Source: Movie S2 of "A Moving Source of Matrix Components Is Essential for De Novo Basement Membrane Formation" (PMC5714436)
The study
The authors film GFP-tagged basement membrane proteins in living Drosophila embryos, and use mutants and altered hemocyte (macrophage) migration to study how the matrix is first built.

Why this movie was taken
It images two matrix proteins along the ventral nerve cord, a known hemocyte migration route. Hemocytes move there in the hemocoel, the fluid-filled body cavity, between the nerve cord and the overlying epithelium. Confocal microscopy, two parts, each in a different embryo. Part 1: LanA-GFP, a tagged laminin alpha subunit (green), and hemocytes (magenta); clock in minutes:seconds. Part 2: Col IV-GFP, tagged collagen IV (green), and hemocytes (magenta); clock in hours:minutes:seconds. The parts therefore run at different time scales. Part 2 has three panels: ColIV top left, Hemocytes top right, Merged below. A title card opens the movie. The caption does not give the exact hemocyte marker, embryo stage, frame interval or scale.

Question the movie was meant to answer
Where is each tagged protein seen relative to the hemocytes and their surroundings, and how does this change over time?

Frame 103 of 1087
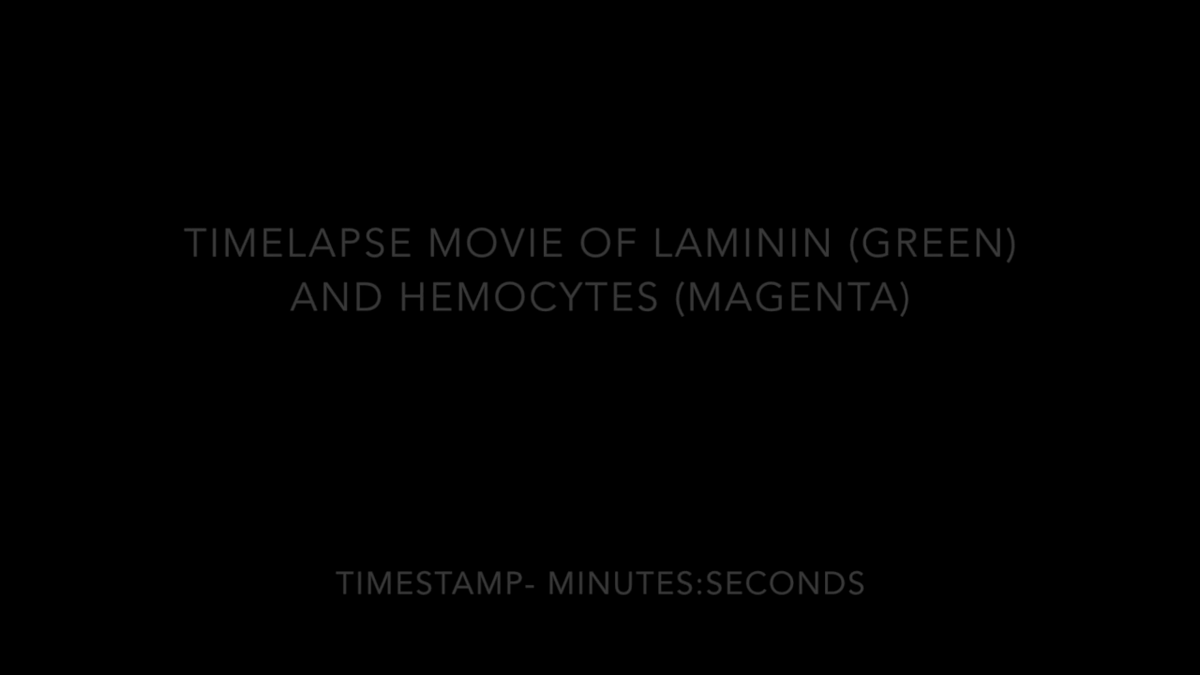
Embryonic hemocytes, the macrophages of the fly, migrate through the hemocoel in the narrow space between the ventral nerve cord and the overlying epithelium, surfaces that come to be lined by basement membrane. Laminin, a heterotrimer of alpha, beta and gamma chains, generally starts such a sheet: it binds cell-surface receptors such as integrins and dystroglycan and polymerises into a network. Collagen IV, secreted as a triple-helical trimer, joins it and adds mechanical strength. From other work, Drosophila hemocytes produce much of the embryo's matrix, including collagen IV, and hemocytes lacking their own laminin migrate poorly.

What is open is how secreted subunits become a sheet. Hemocytes could lay matrix down locally along their path, or release soluble protein that spreads through the hemocoel and assembles on distant surfaces. Local deposition predicts new signal appearing beside or behind migrating cells; a diffusible supply predicts a more even rise, including where no hemocyte has passed. LanA-GFP and Col IV-GFP need not behave alike.

No tissue is visible yet. The card announces laminin and hemocytes on a minutes-and-seconds clock, a scale suited to following individual cell movements, so the starting state of the matrix cannot yet be judged.

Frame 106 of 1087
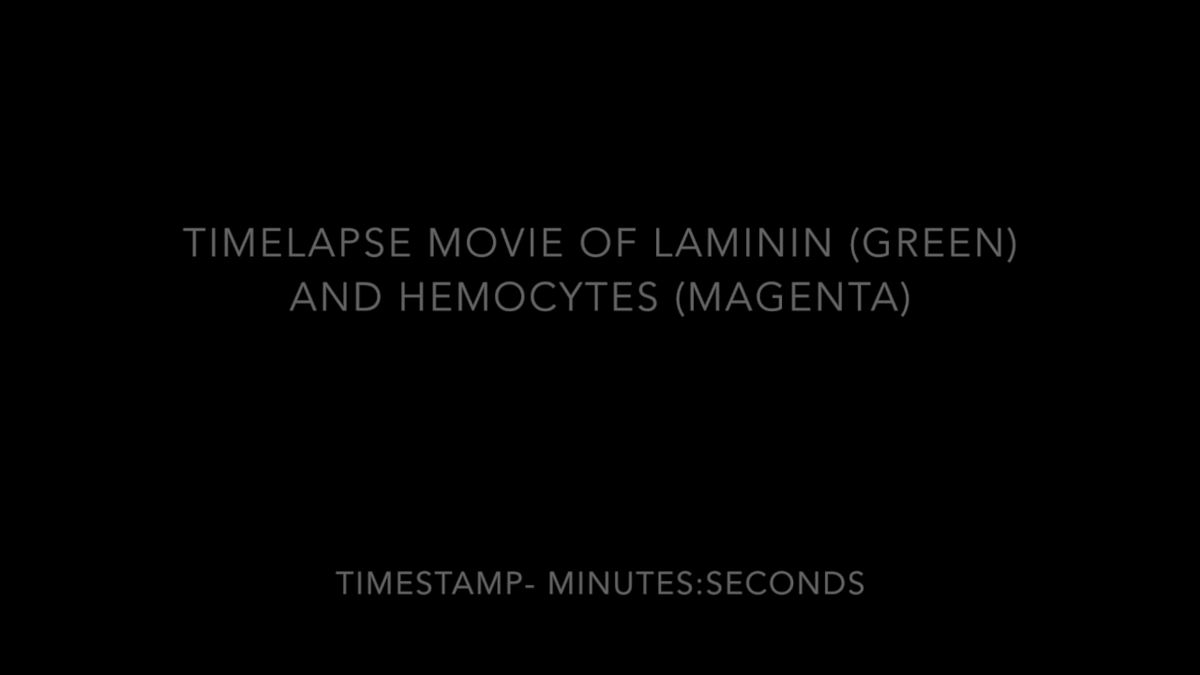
The embryo is still out of view: only the title card for the laminin part is showing, so these frames say nothing yet about hemocyte movement or laminin assembly, and both supply models remain open.

When tissue appears, one point will matter for reading LanA-GFP. The tag travels with the alpha subunit, so it reports laminin still inside a producing cell's secretory pathway as well as laminin already secreted and bound to a surface. Signal that moves with a hemocyte could therefore be cargo, or matrix the cell has engulfed, while signal that stays on the nerve cord or epithelium after the cell leaves would more likely be deposited matrix. Overlap with a hemocyte in a single frame would not by itself show local deposition.

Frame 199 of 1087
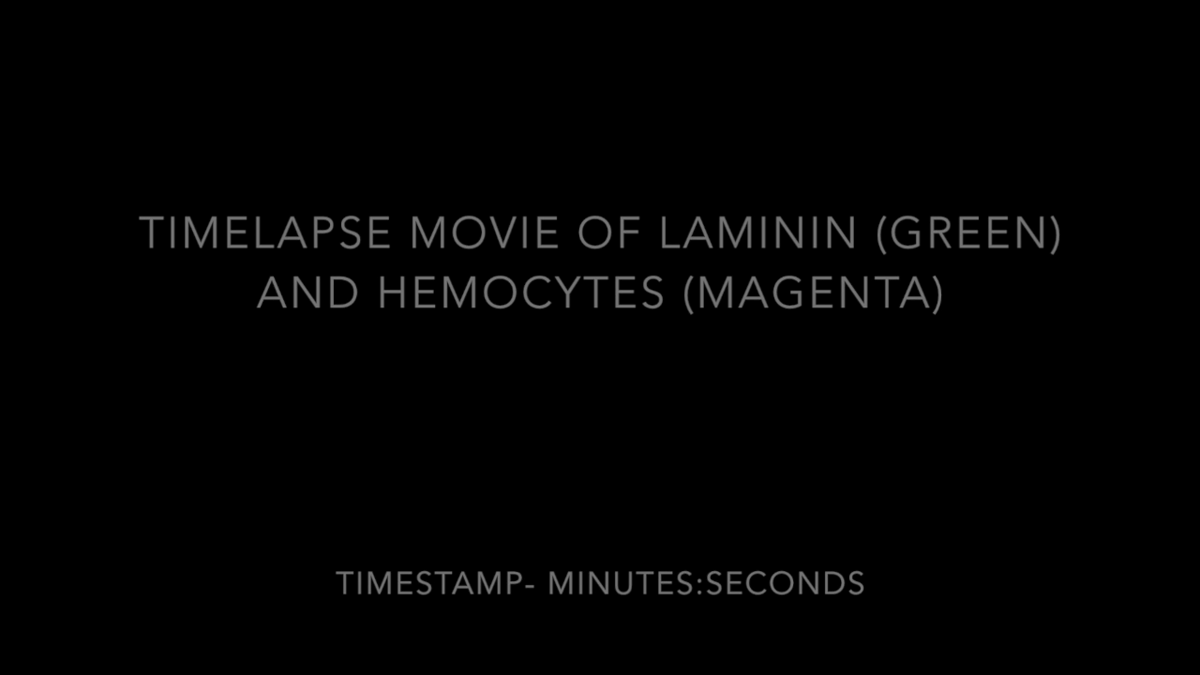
The embryo has still not come into view; the laminin title card runs and begins to fade, so this interval adds nothing about hemocyte movement or laminin assembly, and both supply models stand where they were.

One further point will help once tissue appears. The hemocytes may not be the only source of laminin here: from other work, several embryonic tissues besides hemocytes express laminin subunits. LanA-GFP already lining the nerve cord or epithelium ahead of the cells would therefore not by itself separate diffusion of hemocyte-made laminin from secretion by the lining tissue or by other cells. The movie can show where laminin builds up relative to hemocytes, but deciding who made it will probably need the study's mutants and altered migration.

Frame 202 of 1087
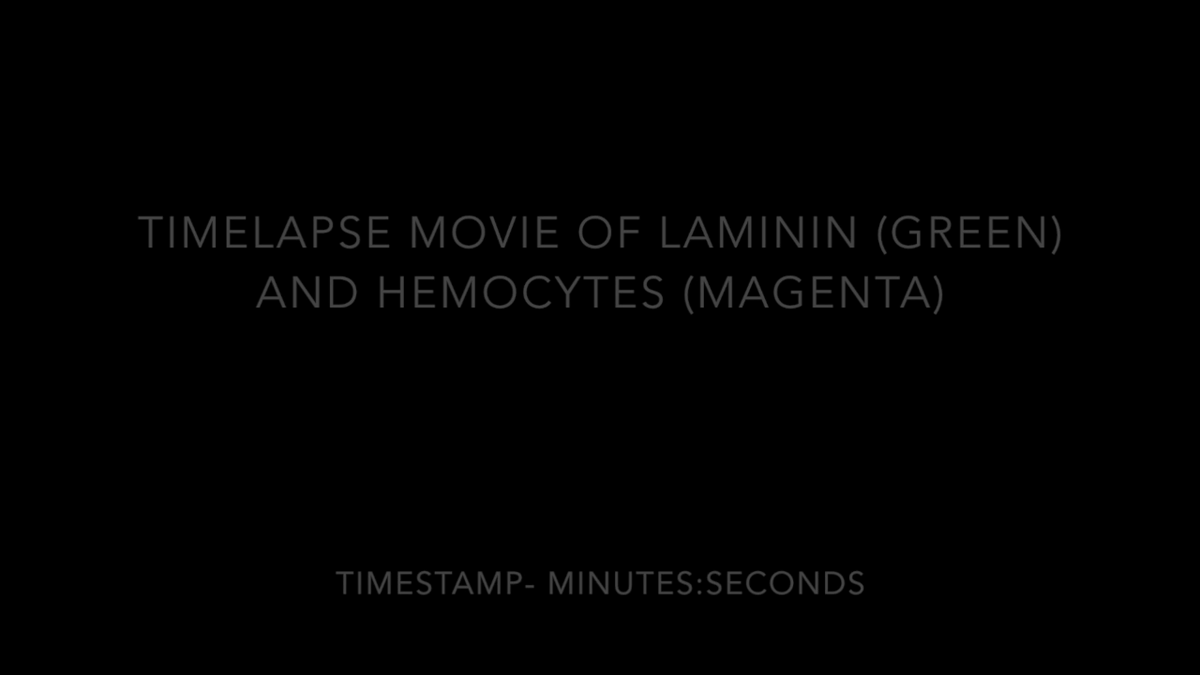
The embryo is still hidden: the laminin title card only fades further, so neither hemocytes nor LanA-GFP can be assessed, and the fading reports nothing about the tissue. Local deposition and a diffusible supply both remain possible.

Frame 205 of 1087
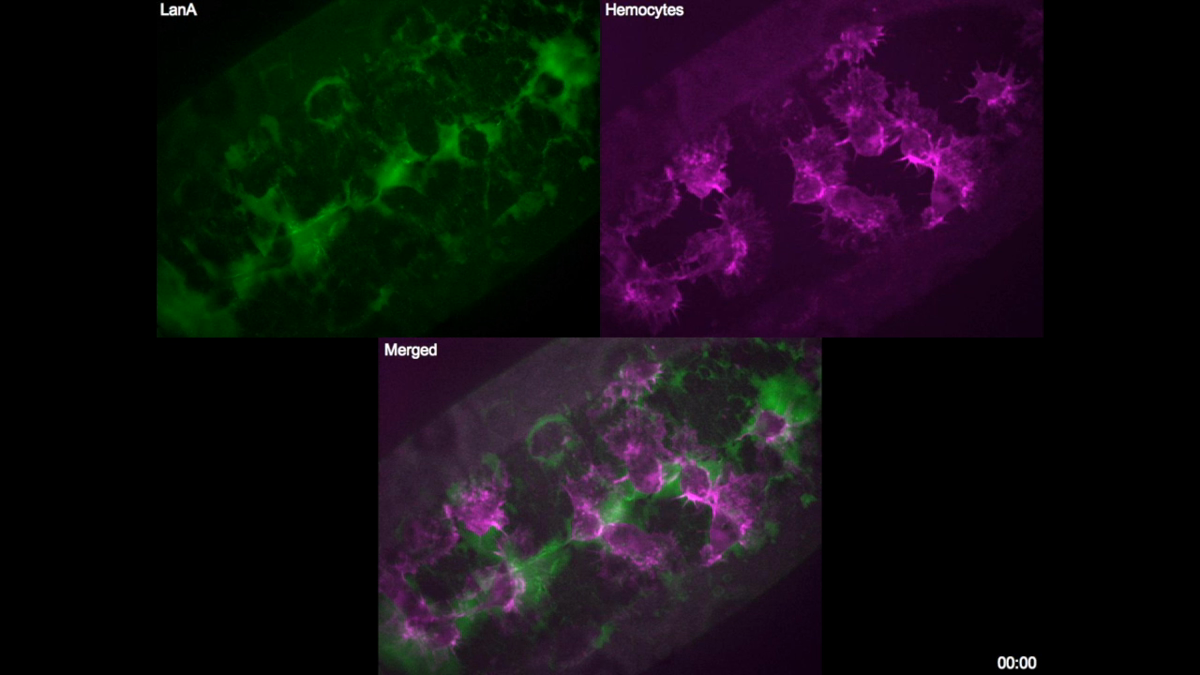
Hemocytes are spread through the hemocoel over the ventral nerve cord, with broad, ruffled margins and spiky protrusions typical of actively migrating cells, some of them touching neighbours. Much of the LanA-GFP is outside them: it forms a broken tract between the cell groups, with wedge-shaped patches, strands and a ring where there is little hemocyte signal. Several rounded gaps in LanA match hemocyte bodies, so the brightest signal is probably extracellular rather than cargo inside these cells.

The smooth, wedge-like patches could be soluble laminin pooled in hemocoel fluid and squeezed between cells and tissue surfaces. Along the midline they recur at intervals, so they probably mark the channels that pass through the nerve cord there; another movie of this study labels such channels filled with collagen IV. The finer strands could be laminin already bound to a surface. Because laminin is already present at this first time point, its source cannot be read from here. The clock stays at 00:00 and nothing moves yet.

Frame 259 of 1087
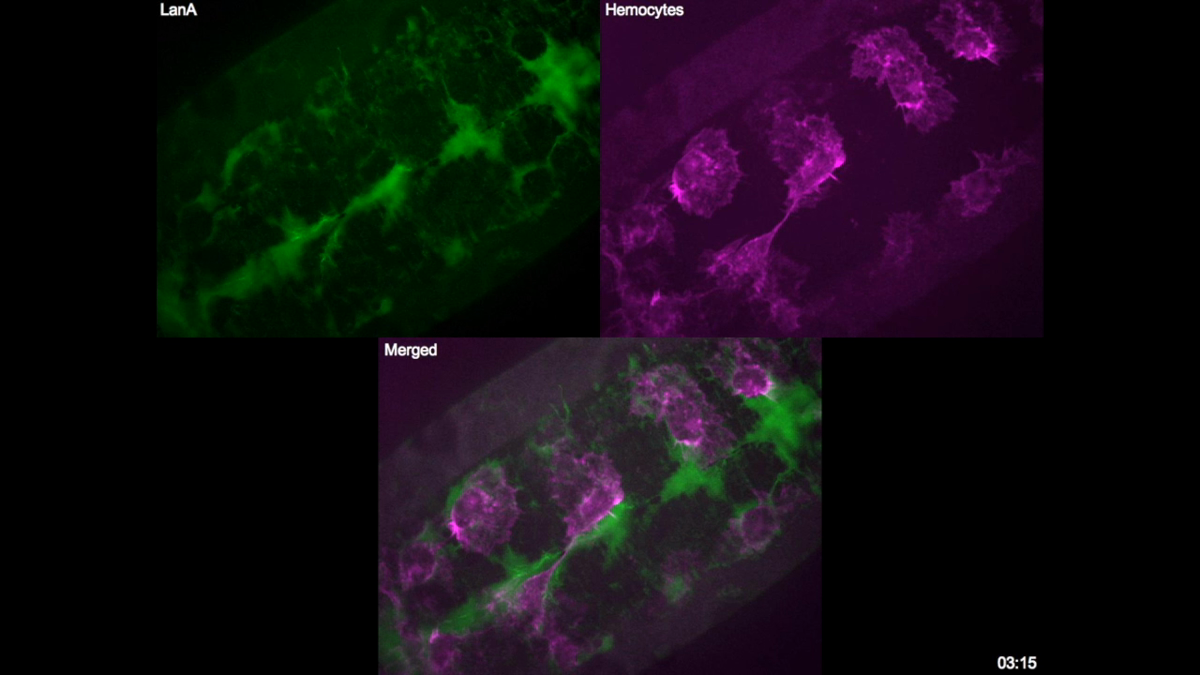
Hemocytes break up their clusters and crawl apart, and the extracellular laminin changes shape with them, as expected if much of it is soluble protein in hemocoel fluid. As cells shift beside the midline tract, a narrow LanA-GFP patch opens by 02:45 into a broad star whose concave edges fit the rounded bodies around it. The ring seen at the start shrinks and is gone by 01:45. Anchored matrix would hardly remodel within tens of seconds, so cells are probably displacing pooled fluid. The midline tract persists but keeps changing outline, perhaps because the cavity is deepest there.

Ground the hemocytes vacate shows no obvious bright laminin trail, which weakens bulk deposition along their path, though a thin film could escape detection.

Two hemocytes touching at 01:45 pull apart until only a thin tether joins them. In other work, colliding hemocytes repel one another by contact inhibition of locomotion, a plausible cause here.

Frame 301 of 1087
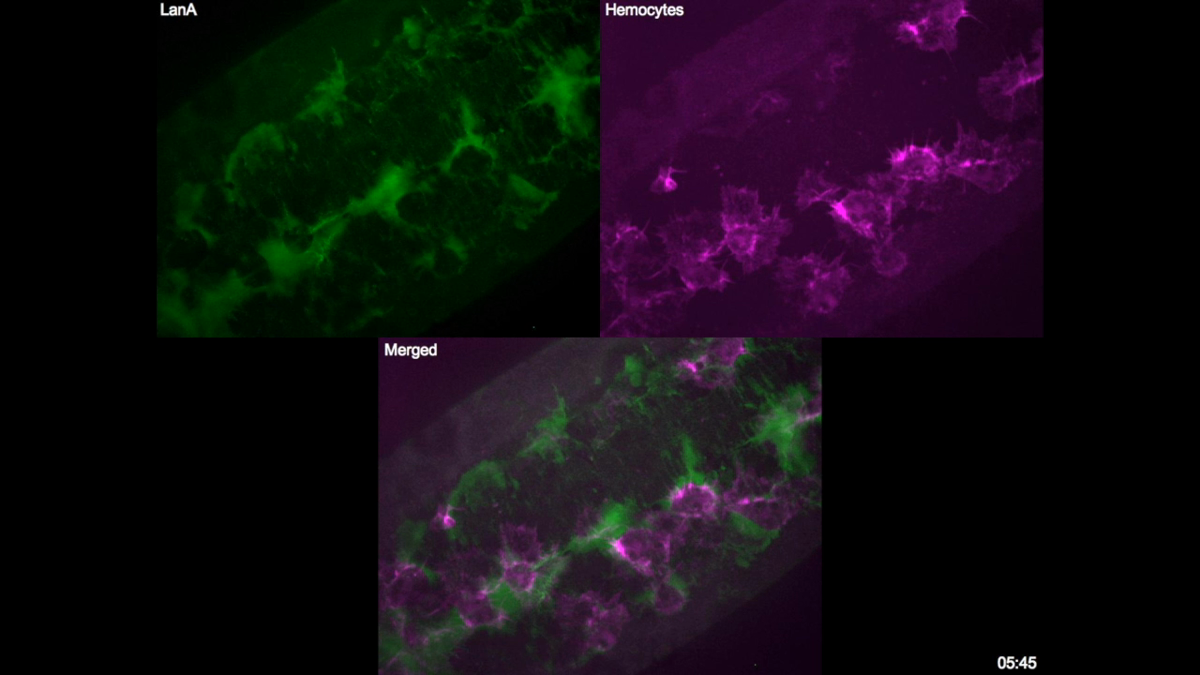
Hemocytes leave one flank of the nerve cord and gather at and beyond the midline, and laminin redistributes around them without travelling as cargo. The tether stretches at 03:30 and is gone by 04:00, and its upper cell recoils into a compact shape. Most shifting happens between 04:30 and 05:00, when cells from that flank reach the midline and join others. The main midline LanA patches stay roughly in place, so the embryo has not simply drifted. The renewed crowding shows that any contact repulsion is transient.

As one lateral hemocyte shrinks away, the laminin arc along its outer edge broadens, and a spiky patch forms farther along the same flank, consistent with fluid filling freed space. A rounded gap in LanA still fits a hemocyte body. Most vacated ground stays dim, perhaps because epithelium and nerve cord lie close together there. Fine LanA speckles and short parallel streaks remain without cells above them, probably surface-bound laminin, though their maker is unresolved.

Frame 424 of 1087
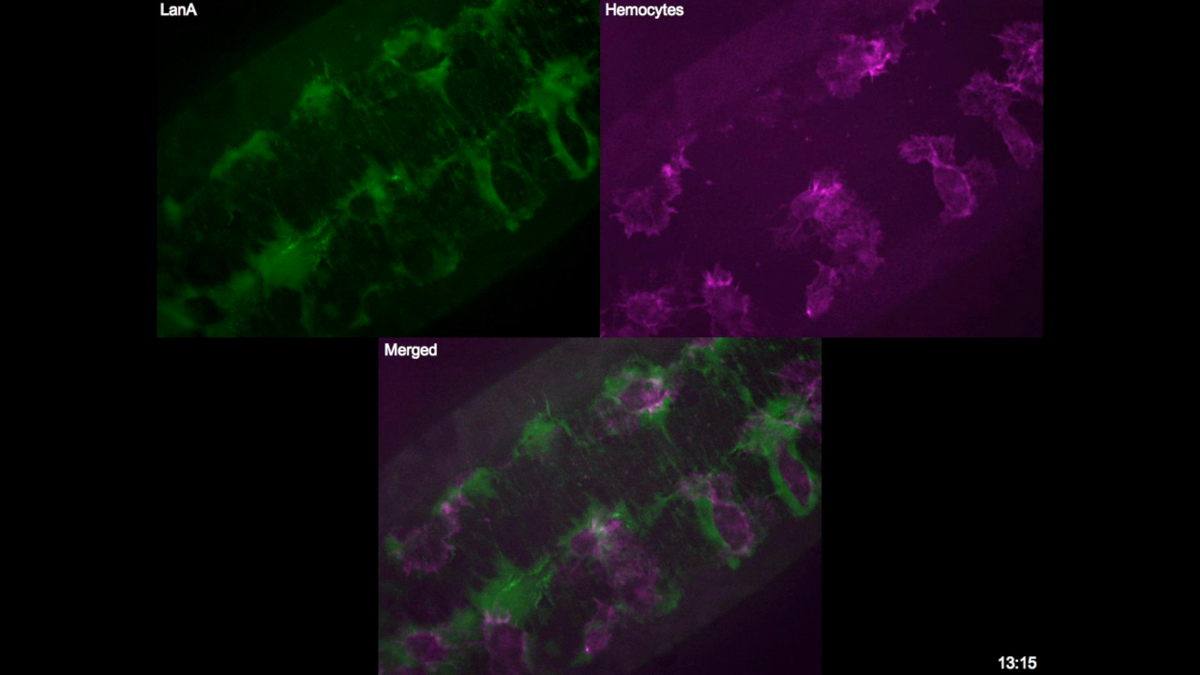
Hemocytes cross the formerly empty flank between the midline and the lateral edge and then leave it, which directly tests local deposition. Broad, fan-edged cells spread into this ground by 09:30, several occupy it at 10:45 and 11:45, some joined by thin processes, and by 13:15 it is largely clear again. No single bright path follows any cell, but the ground does change: LanA that was speckled becomes drawn into longer, parallel streaks running across the cord, clearest toward one end of the field from about 12:00. Thin deposition spread over many visits could do this; so could ordering of laminin already there, or a slight change of focus.

Pooled laminin keeps moulding itself around the cells: by 13:15 LanA rims two elongated hemocytes on the opposite flank, one in a nearly closed loop. Patches on the midline and lateral edge wax and wane yet return at similar sites, suggesting that cavity shape sets where fluid collects. Bright streaks over one midline patch are probably surface-bound laminin. One rounded LanA gap near the midline lacks hemocyte signal, so not every gap is a labelled cell; tissue contact or an out-of-focus cell could explain it.

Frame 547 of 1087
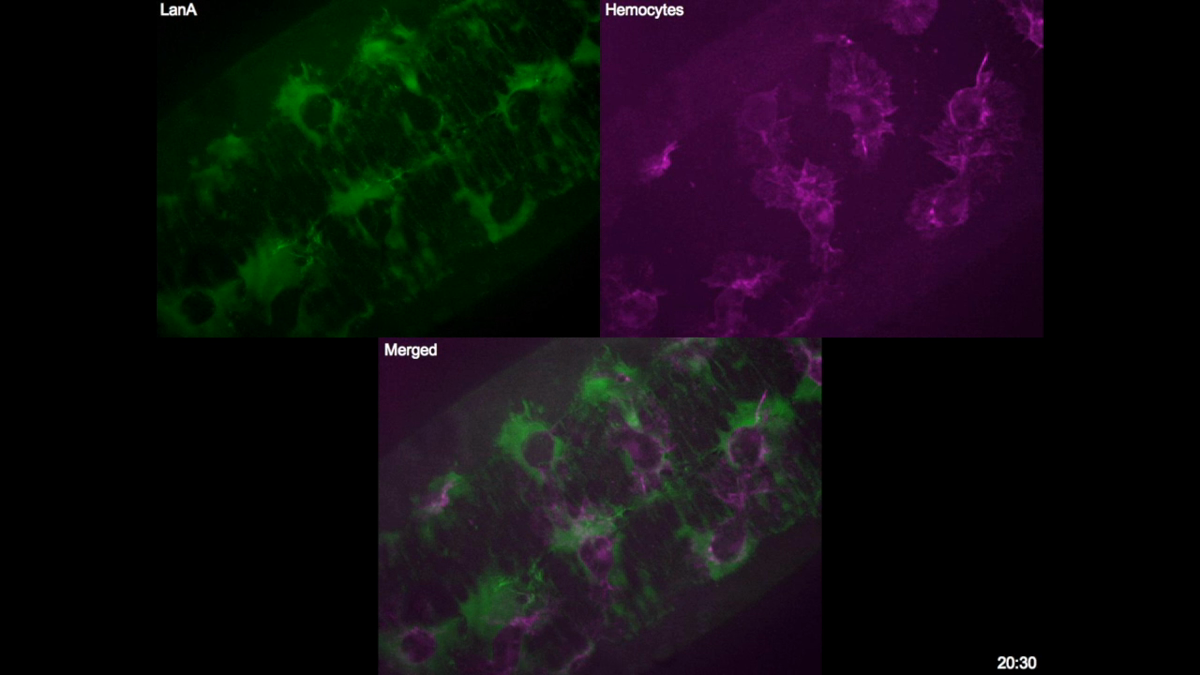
Hemocytes keep crossing and recrossing the hemocoel, and laminin reshapes around their thick cell bodies, which strengthens the fluid-displacement reading. By 20:30 at least five rounded LanA gaps line up with hemocyte bodies, while the thin lamellae spread beyond them leave no such gap. On one lateral edge a laminin ring forms by 15:30 and lasts to 20:30 around a dim hemocyte, so gaps that seem empty may hold cells lying out of focus.

A crowd of hemocytes packs onto one flank at 16:45 and disperses by 18:00. No cell leaves a bright path, yet by 20:30 dense parallel LanA streaks cross both flanks of the cord. In other work, hemocytes deposit laminin in streak-like trails, some within two minutes (PMC5695906), so repeated thin deposition is possible. The nerve cord also shortens by about 4% along its axis in these minutes, so tensing or wrinkling of an existing film could order it too. Overall LanA rises little.

On one midline patch, strands already feathery at 14:00 splay into a more branched array after hemocytes visit around 15:30 to 16:45. Migrating cells may be tugging surface-bound laminin, though the shortening tissue could also do this.

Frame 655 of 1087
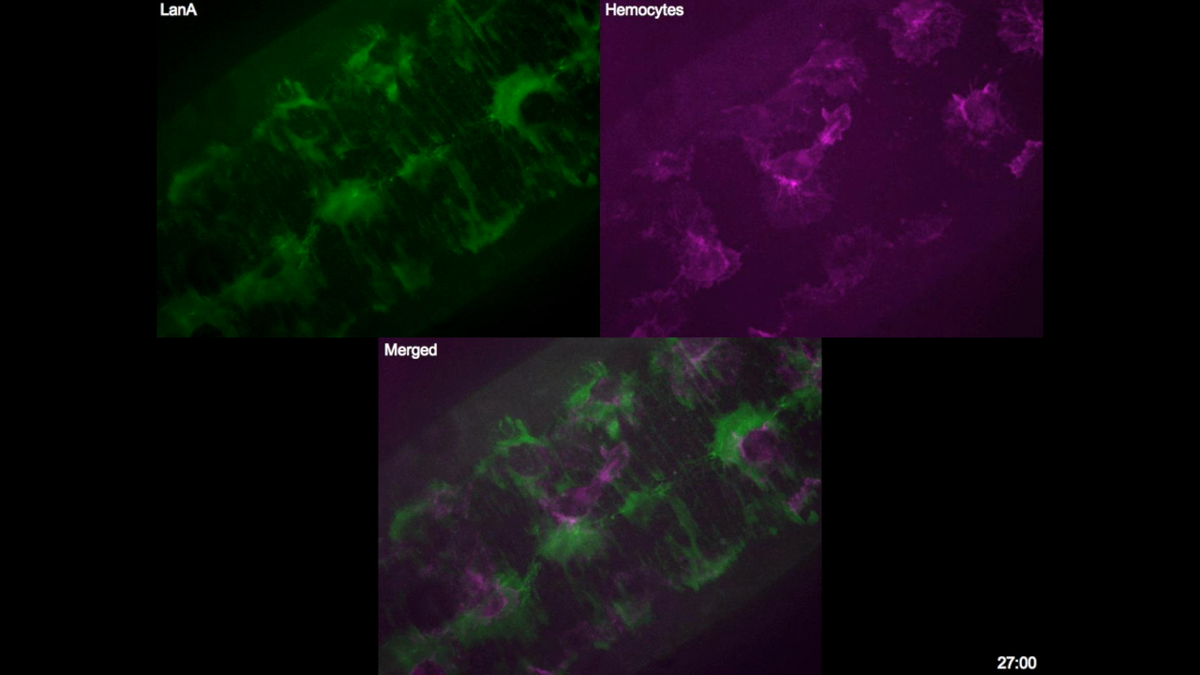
Hemocytes carry on patrolling, and one site on the lateral edge shows laminin being pushed aside and flowing back. The LanA cup there shallows at 21:30 as its hemocyte flattens, then becomes a near-complete ring around a thick cell body at 23:45 to 24:45. By 26:00 the cell has thinned and largely gone, and the ring has collapsed into a strip along the edge. Such quick reversal fits soluble laminin filling whatever space the cell leaves, rather than a coat deposited around it.

The midline gives the complementary case. By 27:00 a hemocyte spreads a thin fan directly over a LanA patch, which stays bright beneath or above it, while the cell's thicker body sits beside it. This supports cell volume, rather than mere contact, as what excludes the pool.

The transverse LanA streaks stay dense on both flanks, as bound matrix should, while overall LanA does not clearly rise. The nerve cord goes on shortening, by nearly a tenth of its imaged length since the start, and carries its laminin pattern along the axis. In other work the cord condenses from stage 15 as collagen IV assembles on it (PMC10390342), so this may be that process beginning. The feathery midline strands gather into a narrower tuft by 26:00 beside a hemocyte; pulling by the cell or tissue movement could cause it.

